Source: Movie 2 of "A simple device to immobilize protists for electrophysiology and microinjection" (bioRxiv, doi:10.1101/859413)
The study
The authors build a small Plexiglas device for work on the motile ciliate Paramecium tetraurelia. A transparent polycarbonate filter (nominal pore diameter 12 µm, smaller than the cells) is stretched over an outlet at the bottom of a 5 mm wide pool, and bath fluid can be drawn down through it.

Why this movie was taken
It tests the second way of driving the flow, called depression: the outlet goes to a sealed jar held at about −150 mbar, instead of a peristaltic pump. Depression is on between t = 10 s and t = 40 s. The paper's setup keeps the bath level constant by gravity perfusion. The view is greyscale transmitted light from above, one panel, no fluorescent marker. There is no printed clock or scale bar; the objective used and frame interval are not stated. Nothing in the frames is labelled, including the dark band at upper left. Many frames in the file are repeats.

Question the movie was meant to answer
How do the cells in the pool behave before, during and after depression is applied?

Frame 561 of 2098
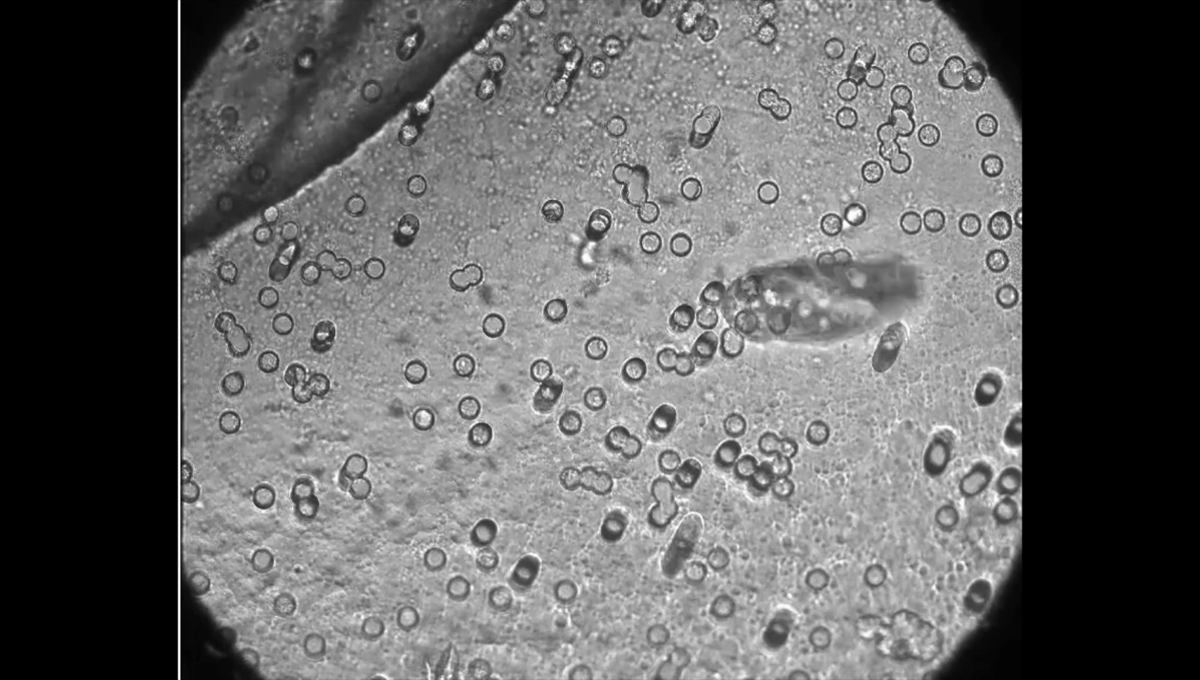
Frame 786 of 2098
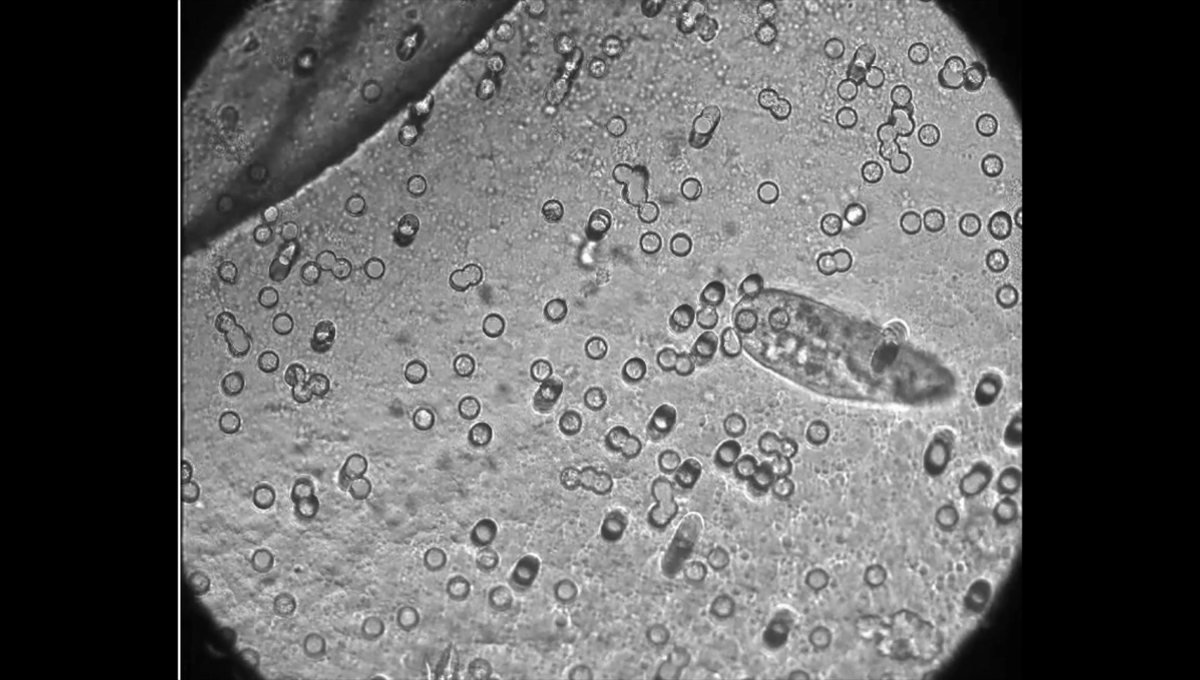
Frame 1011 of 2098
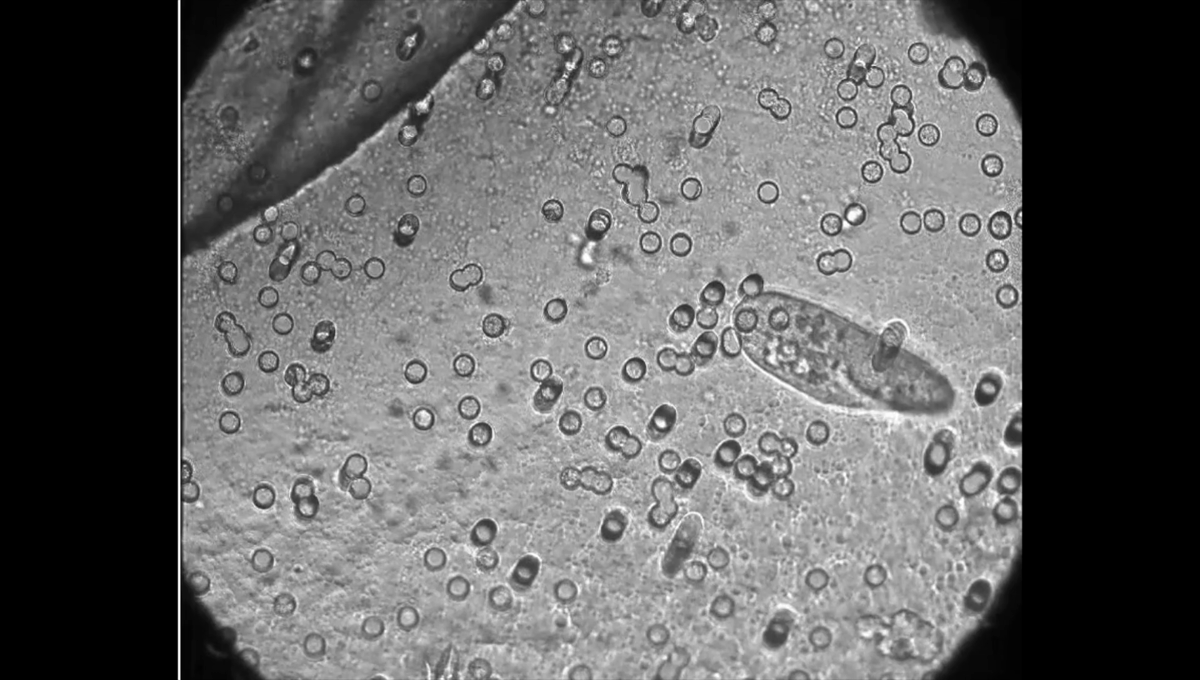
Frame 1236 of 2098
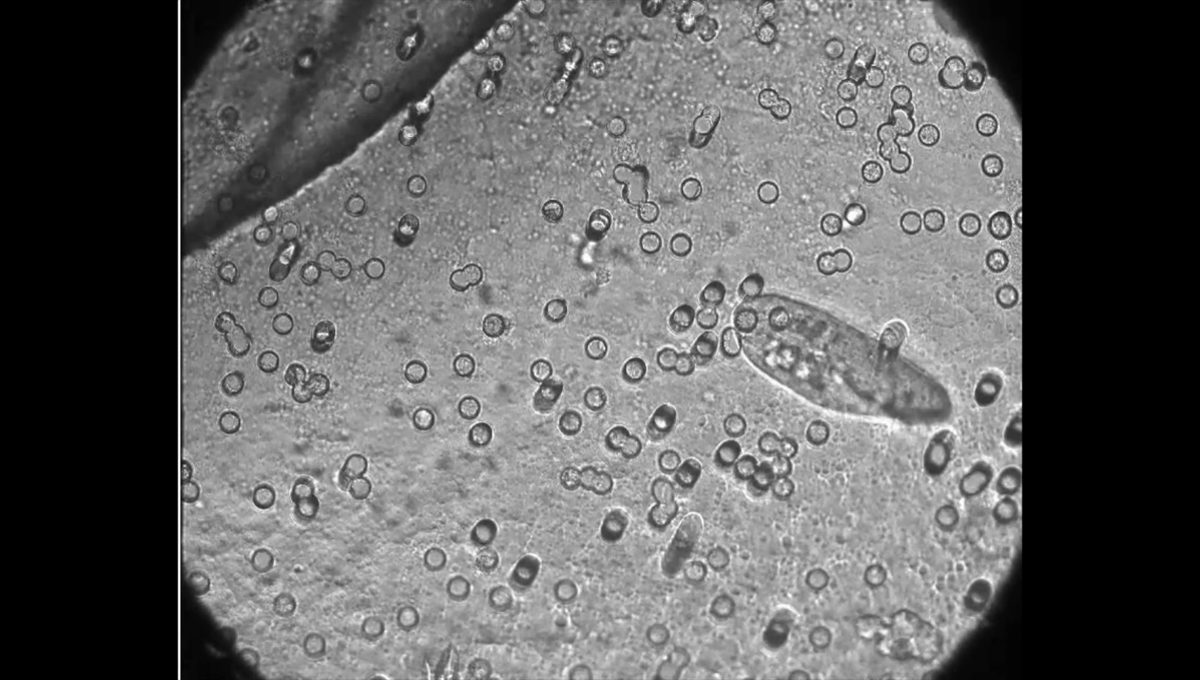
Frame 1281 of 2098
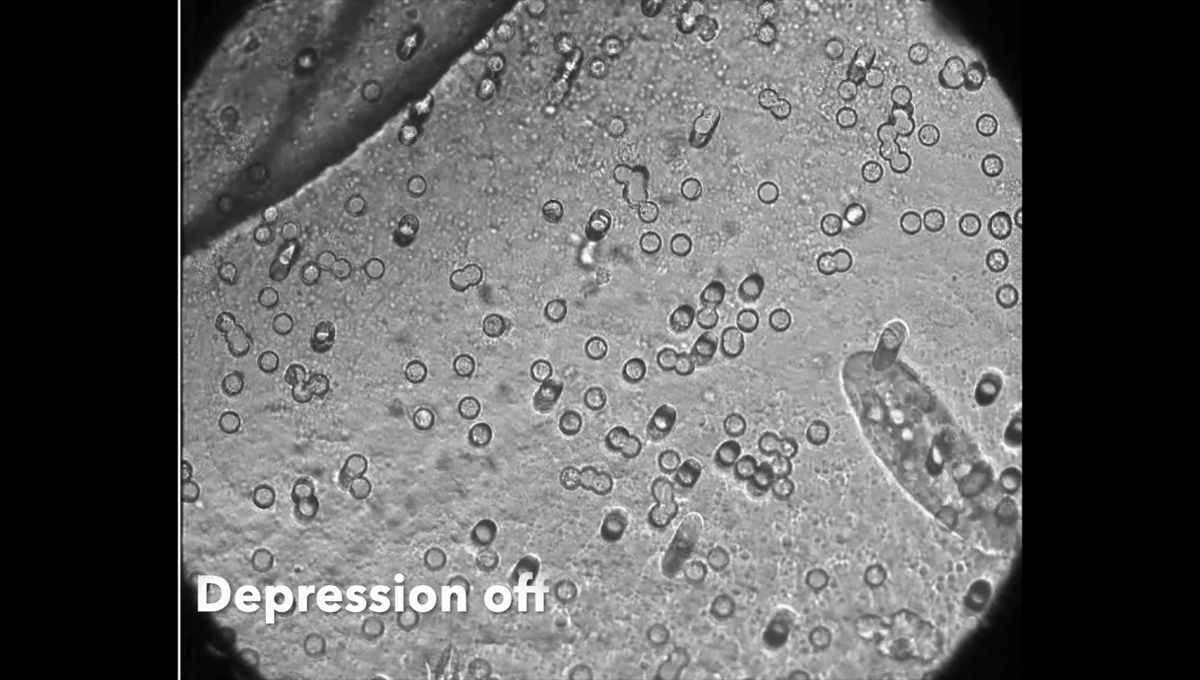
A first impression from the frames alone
The captive lands rear-first, pivots on its rear, and leaves with its front leading. Seen: the trailing, inclusion-rich end sharpens first over a few pores and stays there for about 700 frames. The opposite end begins blurred, swings by 20-25 degrees, sharpens later, and leads on departure. Inference: a cell swimming against downward flow points its front upstream, so its rear meets the pores first. Known from other work: mechanical stimulation of the rear of Paramecium hyperpolarises it and increases forward beating, while front stimulation causes reversal. Suction on the rear could therefore make the cell keep pulling against the hold without the repeated backing that front contact would cause. One complete capture cannot show a preference.

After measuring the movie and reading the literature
One suction-held Paramecium pivots on its rear end
One Paramecium sucked onto a filter came to rest rear end first, swung its front around while the rear stayed put, and left front first; of four other cells in the sister movie only one also pivoted on its rear, so no rule can be drawn.

What cannot be tested comes first. There is no deciliated control, no voltage or beat frequency for the captive, and one complete capture in this movie. Cause and preference are therefore untested.

The description of that one capture holds. The cell arrives moving to the upper right and is down by frame 561. Its vacuole-rich left end comes into focus at once, while the right tip sharpens later. Detail in the bare filter is constant, so this is not a focus shift. The long axis swings from about +1 degree at 577-589 to about +25 degrees at 1253-1261, mostly by frame 721. A less direct measure gives a smaller swing in the same direction. The left end stays over the same pores by eye. On release the narrow right end leads.

The right end is the front. It leads on arrival and departure, and during the hold flicker is concentrated along the front outline and a line resembling the oral groove, while the rear outline flickers no more than bare filter. That these are beating cilia is inferred; the paper says only that held cells keep beating.

Does it repeat? Four cells in the pump movie can be followed, mostly by eye. Cell A pivots widely about its rear and leaves front first, but it was gliding in focus before the hold, touched pores with its front, and later had both ends over pores. Cell C probably touches with its rear and pulls away forward. Cell B catches its leading end and settles over pores at both ends. Cell D's first contact is unresolved, and it seems to back up with the pump on. So the rear pivot is seen in 2 of 5 cells, and rear-first landing clearly in 1 of 5. There is no rear-first rule.

The simplest account is a forward swimmer pinned at its tail, with a free front that can swing. Passive swinging by side flow remains open. Upstream orientation before landing cannot be measured in blurred frames. Hyperpolarisation by rear suction is plausible from the known rear-touch response, but the authors report no apparent voltage change with the pump except in one case.

On release, 2 of 3 cells left front first; cell B moved dark end first, then reversed, like an ordinary avoiding reaction. That the held end decides this is only a lead.

The nearest opened source is a review describing the posterior anchoring on a channel wall while the anterior slides. What is left as new is a suction anchor in two cells. Figures 1, 2 and S1 show no landing or departure.

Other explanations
1. Chance landing: whichever end lies over more pores is caught. For: cell B arrived light end leading, caught that end on a row of pores at 621-629 and settled with pores under both ends; clear rear-first landing is only 1 of 5 cells, with 1 probable. Against: nothing decisive. About 60% as the account of which end is caught; it is compatible with a tether pivot afterwards.
2. Passive swing by side flow or uneven suction. For: no deciliated control. Against: front-concentrated flicker, which shows activity, not cause. About 35% for the swing.
3. Upstream orientation before landing, as the reader proposes. For: anterior-upstream orientation is known. Against: cells glide nearly flat and in several directions under suction; tilt in blurred frames cannot be measured. About 15%.
4. Rear suction hyperpolarises the cell and sustains forward beating. For: the rear-touch response is known; hyperpolarisations in step with the pump in one case. Against: no apparent voltage change in Movie 5; cell D, with its blunt end near a pore, seems to back up under the pump (1085-1101). About 10%; untested.
5. Focus or filter-tilt artefact. Against: pores near the blurred tip stay sharp and the bare-filter score is flat. Under 5%.
6. Front and rear swapped. Against: travel direction, shape, flicker. About 7%.

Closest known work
Nearest, PMC8208649 (opened in passages): review. In a very narrow channel the posterior end anchors on the wall, presumably because tail cilia do not beat, while the anterior slides and the cell bends; in avoiding reactions the anterior turns while the posterior is still; cells face upstream; rear touch gives hyperpolarisation and faster forward swimming. Same: rear anchored, front moving. Left as new: the anchor is suction through pores, seen in 2 of 5 cells.
PMC9946239 (opened in passages): the same device; anterior and posterior ends are assigned, but flow is imaged after the pump stops; in the passages read, the captured end is not scored.
PMC10206458 (abstract only): P. tetraurelia touching pillars; avoiding reactions are mechanically triggered only about 10% of the time, so front contact need not cause backing.
PMC4052044 and PMC6284593 (abstracts only): backing in a dead-ended capillary; sliding on surfaces.

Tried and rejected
Large-threshold segmentation gave unusable axes where passing cells and pores merged with the captive; tighter masks replaced it, with some still discarded. The polar-ring angle diluted the rotation. Registration of the rear locked to static pores. Automatic tracking of cell B arriving and of cell D failed, and dark/light labels flipped for cell A, so these were read by eye. Two other cells entering Movie 2 during suction (865-889, 949-977) were only partly in the field and were not held there. A cell on the filter after flow stopped (1401-1597) moved about and was not used.

